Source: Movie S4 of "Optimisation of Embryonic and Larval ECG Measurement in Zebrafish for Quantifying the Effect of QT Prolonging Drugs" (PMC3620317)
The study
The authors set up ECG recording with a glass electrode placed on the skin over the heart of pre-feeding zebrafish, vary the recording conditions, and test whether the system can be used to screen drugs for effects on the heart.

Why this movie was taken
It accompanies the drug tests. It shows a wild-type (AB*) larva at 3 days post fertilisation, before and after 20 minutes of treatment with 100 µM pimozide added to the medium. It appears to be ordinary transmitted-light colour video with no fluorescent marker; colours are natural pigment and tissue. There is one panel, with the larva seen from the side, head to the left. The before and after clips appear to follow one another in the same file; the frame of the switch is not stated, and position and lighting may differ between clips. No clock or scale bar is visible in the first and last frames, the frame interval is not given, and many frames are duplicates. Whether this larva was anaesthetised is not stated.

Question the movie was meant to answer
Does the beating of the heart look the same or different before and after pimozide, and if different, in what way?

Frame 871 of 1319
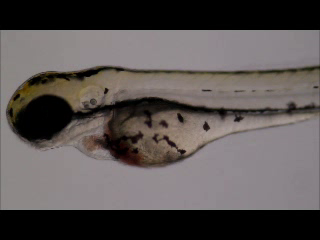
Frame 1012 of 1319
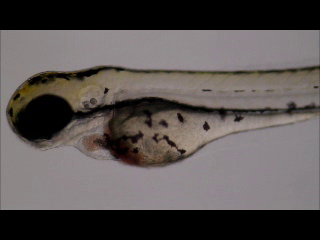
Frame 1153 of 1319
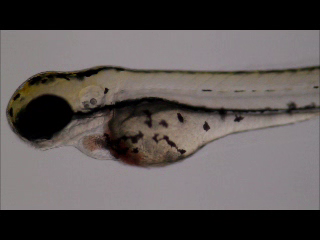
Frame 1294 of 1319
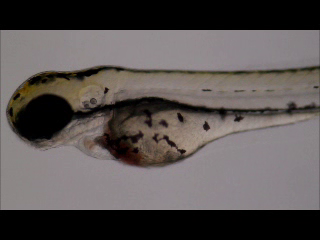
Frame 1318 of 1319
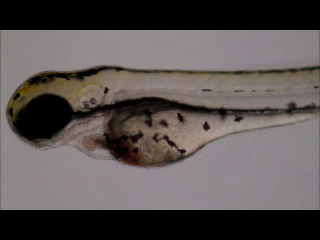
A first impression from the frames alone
Stable beat pairs with Wenckebach-like timing after pimozide. Seen in frames (from the beat-by-beat notes): eight consecutive pairs, with first beats near 904, 961, 1016, 1072, 1126, 1181, 1237 and 1294. Beats are about 20 frames apart within a pair and 35-36 between pairs. The untreated heart beat evenly about every 15.5 frames. Established knowledge: in 3:2 Wenckebach block the pause is shorter than twice the preceding interval, and the whole group equals three pacemaker cycles. Inference: 35.5 is less than 2 x 20, and a group of about 55.7 frames is three cycles of about 18.5. The ratio of pause to short interval does not depend on playback speed. Dropped atrioventricular conduction, sinoatrial exit block with Wenckebach timing, and bigeminy all remain possible. A locked two-beat pattern would be an intermediate state that a plain heart-rate readout would record only as slowing.

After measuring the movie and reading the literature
Drug-treated larval heart beats in stable pairs
After pimozide the ventricle of one zebrafish larva beat in eight steady pairs, a short gap then a long one, in a clip the paper labels atrioventricular block; the film does not show whether a blocked atrial beat or something else causes the long gap.

The test that would decide the cause, an atrial recording during the pause, cannot be made from this film, and its nearest substitute went against the explanation I still rank first.

What is seen is solid. Before pimozide the ventricle contracts evenly, once every 15.5 frames. After 20 minutes it beats in pairs, in 8 of 8 groups, with 19.6 ± 1.0 frames inside a pair and 35.9 ± 0.7 between pairs; a second timing method agrees. Both beats are ventricular contractions with similar maps, the second a little smaller. Splices and duplicate frames do not explain it.

Pairs also fill the treated clips of one terfenadine larva (7 of 7 groups) and one haloperidol larva (4 of 4 complete groups), and are absent from their pre-drug clips. There is no vehicle movie and one larva per drug, so a drug effect is likely but not proven.

The cause is untested. In pimozide the pause is under twice the short interval in 6 of 7 groups, and a third of the group would be a pacemaker 19% slower than before. That fits 3:2 AV block with Wenckebach timing, to which I give about 40%. Three results count against it. Heart motion in the pause equals the yolk background. The implied delay, about one frame, is finer than the three-frame sampling. In haloperidol 4 of 4 groups have a pause longer than twice the short interval, which 3:2 Wenckebach with a steady pacemaker does not allow. The silent pause is not decisive, because the atrium is covered by pigment and was not resolved around the beats either. Bigeminy, sinoatrial exit block and a fixed block with alternating delay remain open.

The source paper captions the clip "AV block with pimozide", and its Discussion speaks of 2:1 AV block, citing Movies S2-S4. Plain 2:1 block would space ventricular beats evenly; these clips do not show that. Its pimozide figure and table give QTc only, and its terfenadine ECG shows alternating complexes called ectopic beats.

The nearest other paper I opened reports 2:1 block in terfenadine larvae with the ventricle held contracted through the missed beat (PMC8533351); here it is relaxed. What is left as new is narrow: a measured, stable two-beat rhythm in three larvae, inside an effect the authors had already named. A two-chamber calcium recording or ECG at this dose, with vehicle, would settle the cause.

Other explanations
1. Bigeminy (coupled second beat, then pause), about 25%. For: silent pause; QT-prolonging drugs; haloperidol 4 of 4 ratios above 2; second beats smaller in all 3 movies (3.8/4.5, 2.7/3.0, 4.1/4.9); source reports ectopic beats with terfenadine. Against: first and second beat maps are alike (0.92, 0.97, 0.85); coupling in pimozide is longer than a whole pre-drug cycle; in terfenadine the short interval is the more variable one (26.5 ± 2.4 against 34.7 ± 0.8).
2. Sinoatrial exit block with Wenckebach timing, or sinus pauses, about 18%. For: nothing in the heart or inflow region moves in the pause. Against: no direct evidence; authors call it AV block.
3. Fixed 2:1 (or higher) AV block with alternating delay, about 12%. For: matches the Discussion wording; one sixth of the haloperidol group is 0.98 of its baseline and one quarter of the terfenadine group 0.92. Against: pimozide would need an atrium faster than before drug (0.89); plain 2:1 block gives even ventricular spacing, which is not seen.
4. Vehicle (drug stocks were used at 1% DMSO), handling or elapsed time, about 3%. Not testable: no vehicle clip.
5. Video artefact, about 2%. Against: checks.

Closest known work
Nearest opened, besides the source PMC3620317: PMC8533351, terfenadine larvae with 2:1 AV block, rate ratio 0.51 in 94%, ventricle staying contracted in the missed beat. Same: drug class, larval heart, dropped ventricular beats. Differs: here the beats come in pairs and the ventricle is relaxed in the pause.
PMC7844309 (opened): review of hERG blockers in zebrafish; bradycardia and 2:1 block in larvae; its pimozide entry is a QT result (10 µM, +17%). No paired rhythm in passages returned.
PMC10531093 (opened): scores 2:1 block and an arrhythmicity index; no pairing in passages returned.
PMC10126419 (opened): chamber-specific scoring; no pimozide passage returned.
PMC11604727 and PMC12905712 (openings only): group beating is classical.
Left as new: the measured stable short-long ventricular pairing after pimozide, terfenadine and haloperidol in one larva each.

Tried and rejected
Atrial beat in the pause: sought by group-averaged motion, heart against yolk energy and a matched filter from first-beat onset (pause maximum 0.06 of 1 in main, 0.18 in terfenadine, 0.18 in haloperidol). None found. The filter is a poor atrial test: its template is mainly ventricular, and with nominal alignment it scores only 0.09 (main) and 0.16 (haloperidol) at the second beat, which shifts by 1-2 frames. Positive control: a second chamber filling as the ventricle empties is visible in the untreated haloperidol clip, with out-of-phase regions in all pre-drug clips, but it is not seen in the treated clips, so a negative there is not decisive.
Also against a simple story: haloperidol shows an extra movement 12-15 frames after the first beat, unresolved; its pre-drug intervals wander between 14.1 and 16.2 frames, which I put down to frame duplication without testing; its pigment pattern looks different before and after, so I cannot vouch that it is the same larva.
"Drug-specific ratio" was dropped for lack of replicates. PCA gave no clean atrial trace. Searches for zebrafish 3:2 or Wenckebach rhythm found no zebrafish match, which is weak evidence.

